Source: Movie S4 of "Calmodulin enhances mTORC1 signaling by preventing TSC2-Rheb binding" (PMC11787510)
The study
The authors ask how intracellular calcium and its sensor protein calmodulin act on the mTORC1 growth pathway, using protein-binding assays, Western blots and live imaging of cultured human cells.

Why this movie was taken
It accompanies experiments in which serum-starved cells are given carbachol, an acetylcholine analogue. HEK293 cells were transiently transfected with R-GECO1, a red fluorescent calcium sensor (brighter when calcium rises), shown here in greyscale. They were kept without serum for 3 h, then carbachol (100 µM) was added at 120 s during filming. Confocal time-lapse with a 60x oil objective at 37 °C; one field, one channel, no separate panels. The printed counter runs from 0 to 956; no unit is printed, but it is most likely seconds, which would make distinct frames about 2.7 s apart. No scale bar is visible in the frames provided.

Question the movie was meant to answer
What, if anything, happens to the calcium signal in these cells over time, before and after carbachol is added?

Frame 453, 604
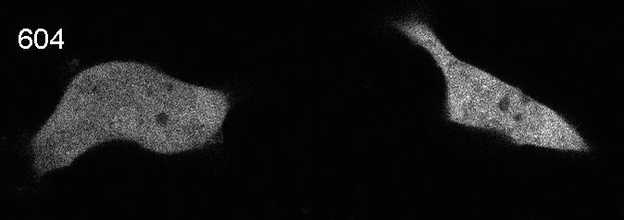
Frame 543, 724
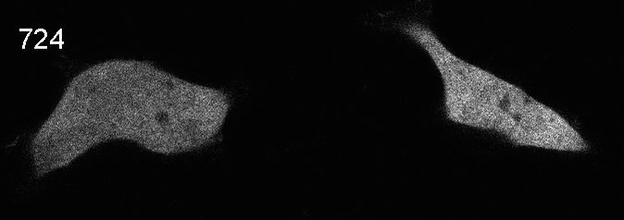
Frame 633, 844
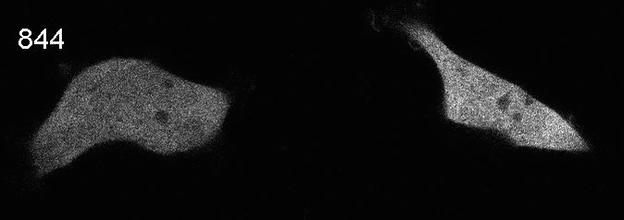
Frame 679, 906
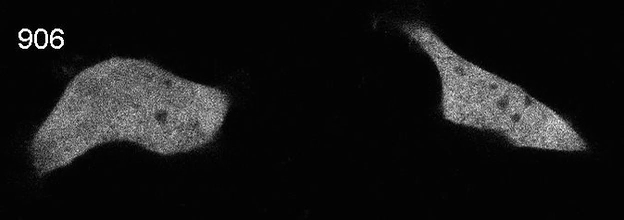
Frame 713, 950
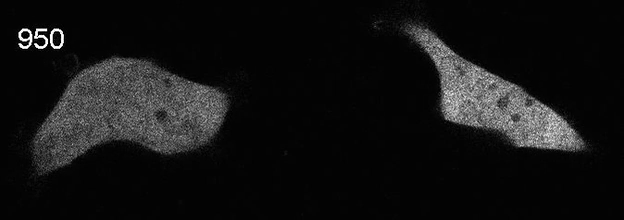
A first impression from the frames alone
A territory that lagged in the first surge leads or exceeds the cytoplasm in later rises. Seen: at 124 this area was among the slow rounded territories. At 604 it stands out as a bordered patch brighter than its surroundings, and it brightens from about 894, several seconds before the general step at 903-906. The patch was already somewhat brighter at rest, so only its timing and extra gain are informative. Established: calcium can enter the nucleus from the cytosol, and nuclear-envelope or perinuclear IP3 receptors can also release it. Inference: the first rise reached this territory from outside, while later rises may start at or inside its envelope. Nuclear calmodulin could then receive a signal partly separate from the cytosolic one.

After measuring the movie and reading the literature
Bordered patch is not first to rise
In one carbachol-treated human cell, a rounded, bordered patch is not the first region to brighten in either of the two late calcium rises that were flagged, although it brightened briefly on its own in two single frames that may or may not be real local signals.

What could not be tested comes first: no DNA dye, no targeted sensor, no receptor block, and about 2.7 s per image. Whether the patch is nuclear, and any mechanism, is inference.

The broad HEK293 cell contains several rounded, bordered territories. The one in question, left of the large dark spot, is visible in every epoch, including before carbachol.

In the first surge it is behind cytoplasm on its left in the same rows, but so is the territory around the big spot. The lag is not special to the patch.

Later it is slightly brighter than expected: its ratio to the surround goes from 1.074 at rest to 1.104 in the trough and about 1.147 in late rises. Most of the contrast was there from the start. The extra 4% is near the top of the cell's range, yet rim cytoplasm gains as much.

Does it lead? In neither of the two flagged rises (0 of 2). At 604, 178 of 308 comparison discs are earlier; at 903, 158 of 308, with or without the bright frame 671. In the 903 rise the tapered end reaches half-rise 1.6 s before the patch. Two measurements lean the other way. In an unflagged bump at 635-699 s the patch is early by 1.4 s, tied with its neighbour. And at 671-677 it is modestly ahead of the cell median. So late rises starting in this territory are not supported, rather than excluded.

What the reader saw at 894 is mainly one frame, 671, when the patch reaches 0.44 of the coming rise and then falls back. A second one-frame brightening occurs at 577 (768 s): 6-12% inside the border and almost nothing just outside. With an outline drawn from earlier frames they measure +6.7% and +8.0%: 2 of 219 late frames. Single excursions that large also occur elsewhere in the cell and in movie S3. Recurrence at one place is rare (0-1 of 206 shifted outlines by second-largest z), but by a looser count 5 of 206 outlines have two high frames, and with a narrow reference ring the patch has as many low as high outliers. I put real local flashes slightly below even odds.

The source paper shows whole-cell averages only. Carbachol-evoked puffs in HEK293 and nuclear calcium release are known. Nothing here bears on nuclear calmodulin or mTORC1. Faster imaging with a nuclear sensor and DNA dye would decide it.

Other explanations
1. Brief calcium release confined to the patch, about 40%. FOR: two events at the same place (2 of 219 frames), sharp border at 577, gone in a frame or two, no image shift or spot-contrast change. AGAINST: one frame each, 671 spills over the border, singles of equal size elsewhere, narrow-ring skew unremarkable. Cause untested.
2. Chance or codec noise, about 50%. FOR: z 4-5 singles at other positions, in the neighbour cell and in S3; pre-carbachol z of 4.1 and -4.6 at the patch itself. AGAINST: second-largest z equalled in only 0-1 of 206 masks.
3. Focus jitter, about 10%. FOR: patch brighter at rest. AGAINST: most other territories unchanged in those frames (T2 z 2.1 at 577); registration smooth.
4. The 4% extra gain reflects shape, thickness, offset or sensor environment, not more calcium: plausible, since registration drifts 2-4 px over the movie and rim cytoplasm gains equally. Untested.
5. Patch-first initiation of late rises: about 10-15%. FOR: the 635-699 s bump and frames 671-675. AGAINST: 604 and 903 lags, with half or more of the cell earlier.
6. Patch and big-spot territory as one early region in the slow 600-700 s phase (lags -1.4 and -1.4 s): possible, not separated from an earlier fall.

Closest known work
Nearest: PMC7253181 (opened, passages). Same cell type and agonist: carbachol in HEK293 evokes local puffs, mainly in the initial phase. Differs: TIRF of cytosol, puffs of tens of ms, no bordered territory or late single flashes.
PMC3599436 (opened, passages): review; the nucleus can make localized IP3-receptor calcium signals. Same mechanism as rival 1; other cells and stimuli.
PMC4957432 (opened, passages): model; nuclear and cytosolic signals may be partly independent.
PMC1950097 (opened, passages): no measurable delay at the nuclear border in hippocampal neurons; fits the patch rising with the cell.
PMC13254598: opening only.
Left as new: at most, two possible one-frame flashes of a bordered territory minutes after carbachol in one HEK293 cell.

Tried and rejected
Patch as initiator of the 604 and 903 rises: not supported by lag fits (with and without frame 671), half-rise map or rise fractions. Not fully rejected for the 635-699 s bump. Large extra gain: reduced to about 4% after dividing by the surround. Flash as drift or focus: no matching change. Flash as a unique outlier: rejected; only recurrence is unusual. The 671 flash as trigger of the 903 rise: signal falls back at 673 (to 0.21-0.27) and the 577 flash is followed by no rise, but the next frames are slightly ahead near the patch, so it cannot be excluded. Two script errors were rerun.

